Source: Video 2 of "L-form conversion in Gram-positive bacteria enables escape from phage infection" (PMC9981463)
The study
The authors expose Listeria monocytogenes and Enterococcus faecalis to bacteriophages or purified phage endolysins (enzymes that cut the peptidoglycan wall), in hypotonic or osmoprotective medium, and examine what becomes of the cells, including whether any cells without a wall are viable.

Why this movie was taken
It follows what is left of a culture long after infection. L. monocytogenes strain Rev2 carrying chromosomally integrated eGFP was infected with A006 ΔLCR, a strictly lytic mutant of phage A006, in osmoprotective DM3 medium. After 18 h, a delay chosen to minimise walled survivors that could overgrow slower-growing cells, the culture was moved to osmoprotective agar and filmed at 30 °C. Single panel: phase contrast (grey) merged with eGFP (green, bacterial cytoplasm). The phage is not labelled. The printed clock runs from 0 to 550 min over 56 frames, about 10 min apart; 0 min appears to be the start of imaging, not of infection. Scale bar 2 µm.

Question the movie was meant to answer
Do the eGFP-labelled cells or bodies present after infection change in size, shape or number over time, and if so, how?

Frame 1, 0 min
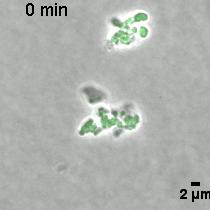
Listeria monocytogenes normally keeps its rod shape, roughly 0.5 µm wide and 1-2 µm long, because a peptidoglycan wall restrains turgor and directs division through the FtsZ septum. A006 ends its lytic cycle with a holin that opens the membrane to an endolysin, which cuts that wall. The endolysin released can also attack uninfected neighbours from outside. In ordinary medium a cell stripped this way bursts; osmoprotective DM3 balances its internal pressure, so a membrane-bound body may persist. The experiment asks whether such bodies are inert remnants or living wall-deficient cells (L-forms) that can grow and multiply.

Eighteen hours after infection, the survivors sit in two clumps of irregular, rounded bodies rather than separate, uniform rods. Many are granules about 1 µm across, while two smooth ovals in the upper clump reach 2-3 µm, wider than a walled rod, which suggests wall loss. These bodies retain eGFP, so their membranes still hold cytoplasm, though that alone does not prove metabolism. Neighbouring bodies, including a large one between the clumps, have little eGFP yet are phase-dark, so they still hold dense material and are not empty ghosts; whether they are poorly expressing cells, thin ones, or debris is open. A single frame cannot show growth, and short walled survivors packed within the clumps remain possible.

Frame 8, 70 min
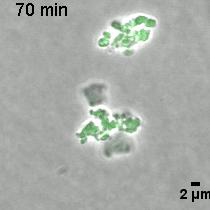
The surviving bodies are pushing out new material in irregular bursts, with no rod elongating or dividing at a septum, which favours wall-deficient cells over walled survivors. In the upper clump, the elongated oval acquires a second lobe by 20 min and the other oval becomes lobed. On the opposite side, a dim body visible from 10 min is replaced by two eGFP-bearing bodies between 30 and 40 min, probably cytoplasm entering a bleb. The lower clump extends small protrusions from 30 min. The eGFP-bearing area rises by nearly half, from about 72 to 106 µm², though unstacking of the clumps could contribute.

In B. subtilis L-forms, excess membrane synthesis raises surface area relative to volume, driving proliferation without FtsZ (PMC4510147). A similar process is plausible here, but whether these lobes have separated is unclear.

Beneath the lower clump, a faint body expands from about 2 to nearly 6 µm across, mostly within 40 min. Such rapid spreading could be osmotic swelling or extruded, dilute cytoplasm rather than biosynthetic growth. The large dim body between the clumps also changes outline, growing a new corner by 60 min, so some dim bodies are deformable compartments, though not necessarily living cells.

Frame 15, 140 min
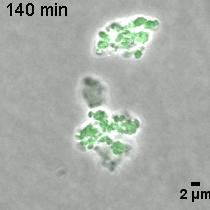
The surviving bodies keep spreading by abrupt extrusion of cytoplasm, with no visible rod elongation or septal division. In the lower clump, an eGFP-bearing body about 2 µm across appears by 120 min within the faint body's area, where only a diffuse patch is seen at 110 min, and reaches about 3 µm and a lobed outline by 140 min, beside a chain of bright granules. That is too fast for synthesis from scratch, so existing cytoplasm probably flowed out of a neighbour or into a dim compartment, though a body moving into focus could look similar. In the upper clump, a round body nearly 2 µm across appears between 130 and 140 min, after smaller lobes emerge at both ends.

The older bodies have not visibly shrunk, and total eGFP-bearing area reaches about 141 µm², roughly twice that at the start. This favours net growth behind the bursts, but flattening of a stacked clump remains possible.

The faint body spreads sideways by 90 min, then into a point by 110 min. The one between the clumps elongates by 80-90 min and then changes little in outline, but its weak eGFP climbs slowly, the first hint that a dim compartment is gaining cytoplasmic protein.

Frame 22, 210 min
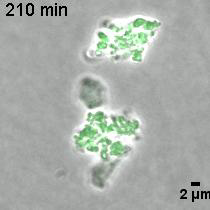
The wall-deficient bodies keep growing outward, and eGFP-bearing cytoplasm now enters space that the faint body beneath the lower clump is leaving. A small round bud on that clump lengthens to about 2.5 µm by 180 min; beside it a projection appears at 190 min and reaches about 3 µm by 200 min, then barely changes. Membrane deformation and cytoplasmic flow could act this quickly, and neighbouring eGFP bodies remain, so redistribution on top of slower growth is likely.

The projection's tip surrounds a phase-bright centre, perhaps a fluid-filled internal vesicle (*Listeria* L-forms are known to make these) or merely a folded lobe. The faint body puts out a new lobe by 150-160 min and advances about 4 µm, more like flow or displacement than isotropic osmotic swelling.

The upper clump sheds or exposes dim material: a dark body by 150 min and a phase-bright, eGFP-poor vesicle by 160 min. Its round body becomes lobed, while the older ovals change little, so activity is uneven.

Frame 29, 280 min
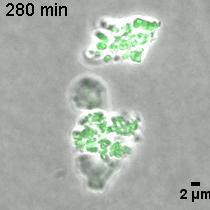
The dim compartments are now enlarging as well as changing shape. The one between the clumps pushes out a pointed lobe by 230 min, then fills out to a nearly round body about 7 µm across by 260-280 min, as a soft membrane without a wall would. Its total eGFP rises only about a fifth while its phase darkness weakens, so water uptake or flattening explains its spread better than added cytoplasm; dark spots near its rim may be internal granules or vesicles.

The faint body beneath the lower clump widens from roughly 7 to 10 µm, sending a lobe back along the clump by 270-280 min while its tip holds position. Displacement by the clump cannot explain this alone, because its total eGFP, though weak, about doubles, which points to inflow or synthesis.

The eGFP-rich bodies change more modestly. A round, dim body just under 2 µm emerges at the upper clump's edge by 220 min and holds clear eGFP by about 260 min, and a formerly dim lobe on the lower clump gains eGFP, probably by cytoplasmic inflow. Clear separation into independent daughter cells is still not visible.

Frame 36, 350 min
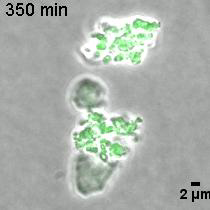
The dim compartment beneath the lower clump keeps enlarging, again unevenly. Its indented flank straightens by 300 min and bulges outward between 300 and 310 min, while its far edge advances about 1 µm; it then nearly stops. A slack, wall-less membrane filling out could do this. Its phase darkness does not fade and its total eGFP about doubles from 280 min, arguing against water uptake alone and for inflow or synthesis of cytoplasm and membrane.

The round body between the clumps stays about 7 µm across, but at 310 min a dark neck abruptly links it to an eGFP-bearing lobe below. Its eGFP rises by about half between 290 and 340 min, starting just before the neck is seen. In Listeria L-forms, membrane tubes carry cytoplasmic GFP between cells (PMC5123018), so this may be a feeding bridge, but simple contact remains possible.

The eGFP-rich bodies mostly rearrange, and their area holds at 171-173 µm². A ring around a phase-bright centre resolves in the lower clump, consistent with an internal vesicle, and a small bud projects by 330 min. The upper clump's bright vesicle enlarges. Wider gaps between lower-clump bodies suggest loosening, though a slight focus change could contribute, and fission remains unproven.

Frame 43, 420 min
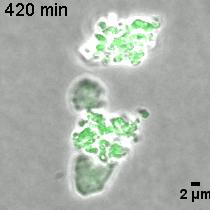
The dim compartment beneath the lower clump now fills with eGFP without enlarging: its total signal rises about 1.6-fold while its outline stays put. Cytoplasmic protein is therefore accumulating in it, by synthesis, maturation or inflow, so its enlargement and its filling run on separate schedules. The round compartment also holds its size, and its eGFP stays nearly level although the neck persists, so the neck gives no visible sign of feeding it now.

The wall-deficient bodies still release material in abrupt steps after long quiet spells. On the lower clump's free edge, the small bud, about 1 µm across, barely moves until 400 min. By 410 min a body about 2 µm long, with modest eGFP, sits about 1.6 µm farther out, then hardly changes. A jump within one 10-min interval fits cytoplasm pushed into a bleb, or a bud breaking loose, better than growth in place. A small dark granule between it and the clump may be the remains of a tether. This is the clearest candidate yet for separation, but a thin membrane link could go unseen and viability is untested.

In the upper clump, a dim patch rounds into an eGFP-bearing body by about 380-400 min, and a phase-bright, eGFP-poor vesicle, probably fluid-filled, bulges from the edge by 420 min.

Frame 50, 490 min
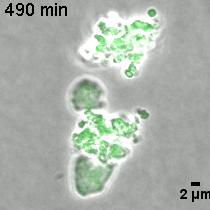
The wall-deficient bodies in the upper clump are extruding again, and this time one probable donor loses material. Its lower-edge eGFP-rich body stays in place through 470 min. By 480 min a narrow lobed body about 3 µm long projects beyond the edge, while the parent region shrinks to a thinner, irregular remnant. That points to existing cytoplasm squeezing out through a deforming membrane, rather than new synthesis. By 490 min the extruded body has reshaped into two lobes, one a ring around a lighter centre, perhaps an internal vesicle or a fold. The lobes still touch, so fission is unproven.

At the opposite edge, a smooth sphere nearly 2 µm across appears between 430 and 440 min, then keeps its size and position. Its roundness suits a wall-less, tension-rounded membrane, and it may be separate, though a thin tether could be hidden.

The body released earlier from the lower clump enlarges slowly, by roughly a quarter in outline, without visibly dividing. Both dim compartments hold their size but gain eGFP, the lower one by about a third, and the round one, level until now, by nearly half. Both therefore appear to be accumulating cytoplasmic protein rather than sitting inert.

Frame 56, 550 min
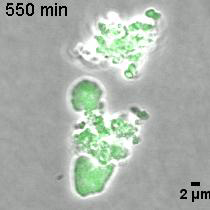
The two large dim compartments fill with eGFP faster than before while barely changing outline: in each, total signal about doubles in the last hour, until both shine quite evenly. Their phase darkness hardly changes, so simple dilution or thickening is unlikely; protein synthesis, eGFP maturation or cytoplasmic inflow fits. Display scaling does not explain it, because most eGFP-rich bodies in both clumps dim slightly meanwhile. The lobe under the round compartment's neck becomes granular and a little paler, but other lobes without a neck pale as much, so it is not a convincing donor. No donor is obvious for the lower compartment, which makes synthesis attractive for both.

Small bodies also bud. The upper clump's sphere acquires a second eGFP-bearing lobe between 510 and 520 min, reaching about 3.5 µm long. The body outside the lower clump sprouts small projections by 520 min, then a darker, eGFP-poor lobe by 540 min. Meanwhile, phase-bright material at the upper clump's edge recedes into granules and faint outlines between 530 and 540 min, probably a collapsing vesicle.

Over the movie, wall-deficient bodies enlarged and multiplied their lobes, supporting viability; complete separation and sustained proliferation remain unproven.

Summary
A006 endolysin cuts the *Listeria* wall, and osmoprotective medium can keep the stripped, membrane-bound cell from bursting. Without a wall, shape depends on membrane supply, tension and cytoplasmic flow. Eighteen hours after infection, eGFP-bearing bodies sat in two clumps beside dim, phase-dark compartments (0 min). By 140 min both clumps had put out new lobes and the eGFP-bearing area had about doubled, with no visible rod elongation or septal division. The dim compartment between the clumps rounded up to about 7 µm by 280 min; the one beneath the lower clump kept spreading until about 310-320 min. Later activity was patchy: a body jumped outward from the lower clump by 410 min, and an upper-clump body extruded a lobe by 480 min while its parent region shrank. At nearly constant size, the lower compartment then gained eGFP from about 350 min and the round one after 420 min, both fastest in the last hour. Bursts probably moved existing cytoplasm, with slower growth behind them, as in the blebbing described for *B. subtilis* L-forms and the external vesicles of *Listeria* L-forms (PMC5123018).

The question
Yes: the bodies changed in size, shape and apparent number, but the movie answers only partly. Size and shape are clear: comparing 0, 140, 280 and 420 min shows irregular enlargement, lobing and extrusion, most strikingly in the dim compartments. Distinguishable lobes increased, and peripheral bodies appeared by 420 and 550 min. True number is uncertain, because thin tethers, overlap and unstacking of the clumps could mislead. Growth was episodic, and no sustained rounds of division were seen. The eGFP gain in both large compartments (350 against 550 min) favours living, wall-deficient cells, but neither wall absence nor phage status was tested directly, and no single body was followed through complete fission.

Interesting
First, both large compartments gain eGFP after their size plateaus, about fourfold between 350 and 550 min, on different schedules that converge in a steep final rise. This could mean protein synthesis, eGFP maturation or inflow. I am confident of the rise, because most clump bodies dim slightly while it is steepest, which display scaling would not give. Its cause is unsure: *Listeria* L-forms do exchange cytoplasm through membrane tubes (PMC5123018), but no donor here pales distinctively. Chloramphenicol would test synthesis; photobleaching one compartment would test inflow.

Second, the lower compartment keeps straight edges and corners while its neighbour is nearly round. It may be a slack membrane pinned by agar, or retain wall fragments. The shape is clear; the cause is a guess. Fluorescent D-amino acids would show nascent peptidoglycan, and a wall stain residual wall; freeing it from agar would test confinement.

Third, phase-bright, eGFP-poor vesicles enlarge at the upper clump, and one recedes into granules by 540 min. They could be internal vesicles, or fluid-filled blebs that lysed. I am moderately sure they are membrane-bound. A membrane dye, a DNA stain and an external fluid tracer would show their contents and origin.

